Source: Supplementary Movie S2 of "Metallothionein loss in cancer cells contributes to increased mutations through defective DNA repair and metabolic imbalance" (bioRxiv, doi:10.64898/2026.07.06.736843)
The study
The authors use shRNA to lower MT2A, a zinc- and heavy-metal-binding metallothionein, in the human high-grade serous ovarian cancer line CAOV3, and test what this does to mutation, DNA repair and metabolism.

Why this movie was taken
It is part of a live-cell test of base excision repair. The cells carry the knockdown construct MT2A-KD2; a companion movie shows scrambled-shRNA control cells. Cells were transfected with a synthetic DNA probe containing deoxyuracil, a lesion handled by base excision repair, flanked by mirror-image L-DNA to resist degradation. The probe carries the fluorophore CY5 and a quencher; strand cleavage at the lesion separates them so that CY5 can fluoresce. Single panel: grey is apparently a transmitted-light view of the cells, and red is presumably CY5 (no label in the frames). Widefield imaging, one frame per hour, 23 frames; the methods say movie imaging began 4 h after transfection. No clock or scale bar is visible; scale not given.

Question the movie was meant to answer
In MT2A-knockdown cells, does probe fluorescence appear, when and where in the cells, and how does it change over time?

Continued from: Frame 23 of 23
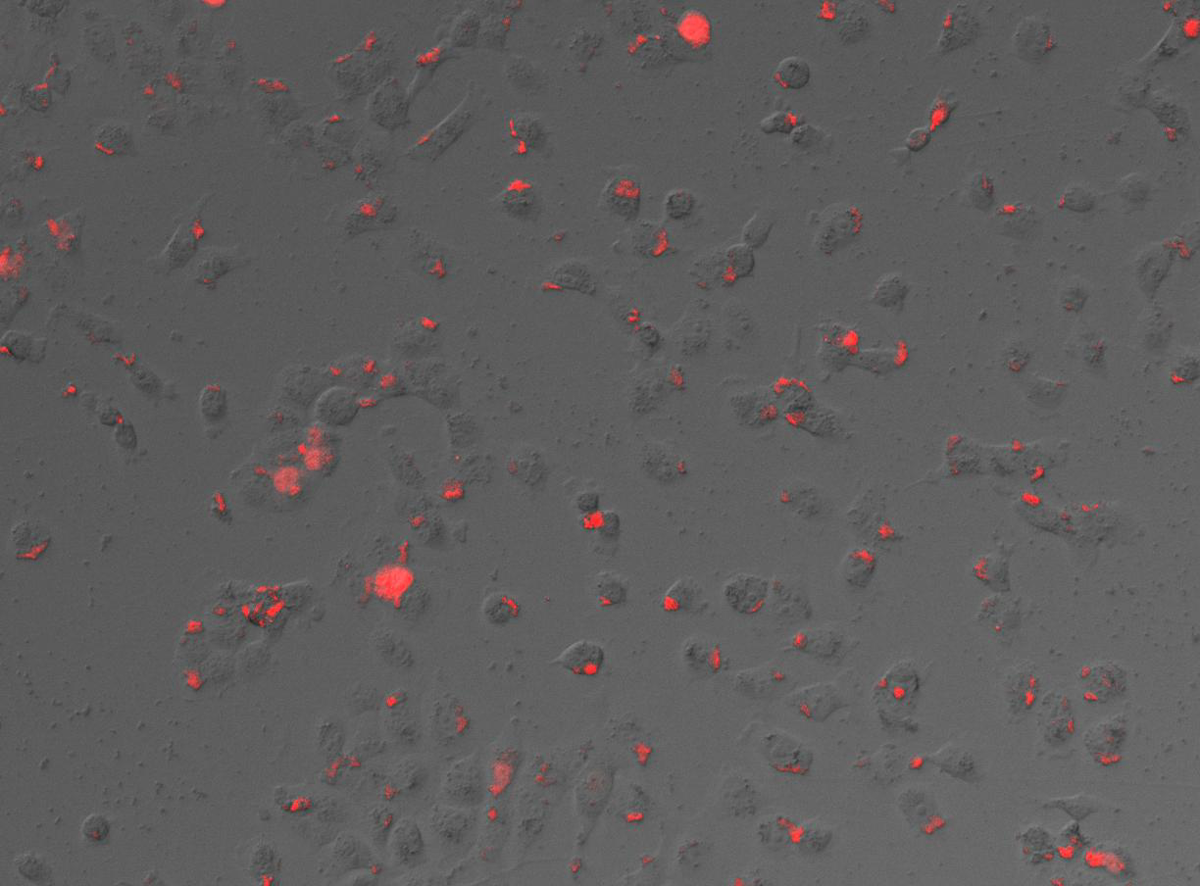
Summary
A cell lights up when it takes up the probe and the fluorophore CY5 is separated from its quencher. In base excision repair, a uracil-DNA glycosylase removes the deoxyuracil and APE1 cuts the backbone; other nucleases, or incomplete quenching, could also give signal. The MT2A-depleted CAOV3 cells showed no CY5 at about 4 h after transfection. Faint puncta appeared at about 5 h, marked roughly a quarter of cells by 7 h, half by 10 h and about 80% by 13 h. By 15 h many puncta had consolidated into clumps at cell edges and contacts, probably vesicles or surface-bound complexes. A few cells filled abruptly, at about 9–10 h and 18 h, perhaps through endosomal rupture or loss of viability. From about 21 h, cells in the left-hand islands gained interior haze, and a neighbouring cell gained a saturated patch at 23 h that kept growing; both lasted to 26 h. The cells kept migrating, dividing and forming islands, and the area they covered rose from about 5% to 15% of the field, so probe loading did not stop proliferation.

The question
The movie answers this partly. Probe fluorescence does appear in MT2A-knockdown cells: none at 4 h (frame 1), first faint spots at 5 h (frame 2), in most cells by 13 h (frame 10), then brighter clumps to the end (frames 12–23). It lies mainly at cell edges and contacts. Interior signal is rare and changeable: an oval in one cell at 17 h (frame 14), a disc at 23 h that became ragged (frames 20–23), and lasting haze in two neighbours (frames 21–23). None is clearly nuclear, whereas related L-DNA beacons entered HeLa nuclei soon after transfection (PMC12379181). In the companion scrambled-shRNA movie, puncta appear on a similar schedule and also mostly at edges, but about twice as many bodies are filled at 26 h and signal per covered cell area is about 1.8 times higher. That direction fits weaker probe activation in the knockdown, but it is one field each, the control has fewer cells, and display scaling is unknown. Neither movie separates uptake from cleavage; that needs replicate fields, an uncleavable probe, an unquenched probe for delivery and a nuclear marker.

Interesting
1. Edge clumps often pass unequally to daughters (frames 14, 15, 17), but some gather at the division site and reach both (frames 16, 17). Inheritance may depend on clump position, making per-cell signal partly a record of division. The unequal sharing is fairly certain, the cause a guess. Lineage tracking with membrane and endosome markers would test it.

2. Clumps stay at the margin in cells with metaphase-like bars (frames 12, 15), when the nuclear envelope has normally broken down. One exception carries a compact patch over its mid-cell bar (frame 17), but it too stays compact and ends mainly on one daughter (frame 18). This suggests bound or enclosed probe, not free cleaved fragments. I am moderately confident. Lysosome and endosome dyes, a surface-DNase wash and confocal imaging would separate the possibilities.

3. A few cells fill abruptly while neighbours do not (frames 6, 7, 15). The first upper-right cell to fill later flattened, lost much of its haze and pinched in two at the end (frames 16–17, 23), and its more gradually filled neighbour migrated, rounded and pinched (frames 15–19). Transient endosomal release could explain this, but death remains possible for the saturated top cell. My confidence is low. A galectin rupture reporter, a viability dye, frames every few minutes, and UNG or APE1 inhibition would show whether release comes first and whether repair enzymes make the signal.

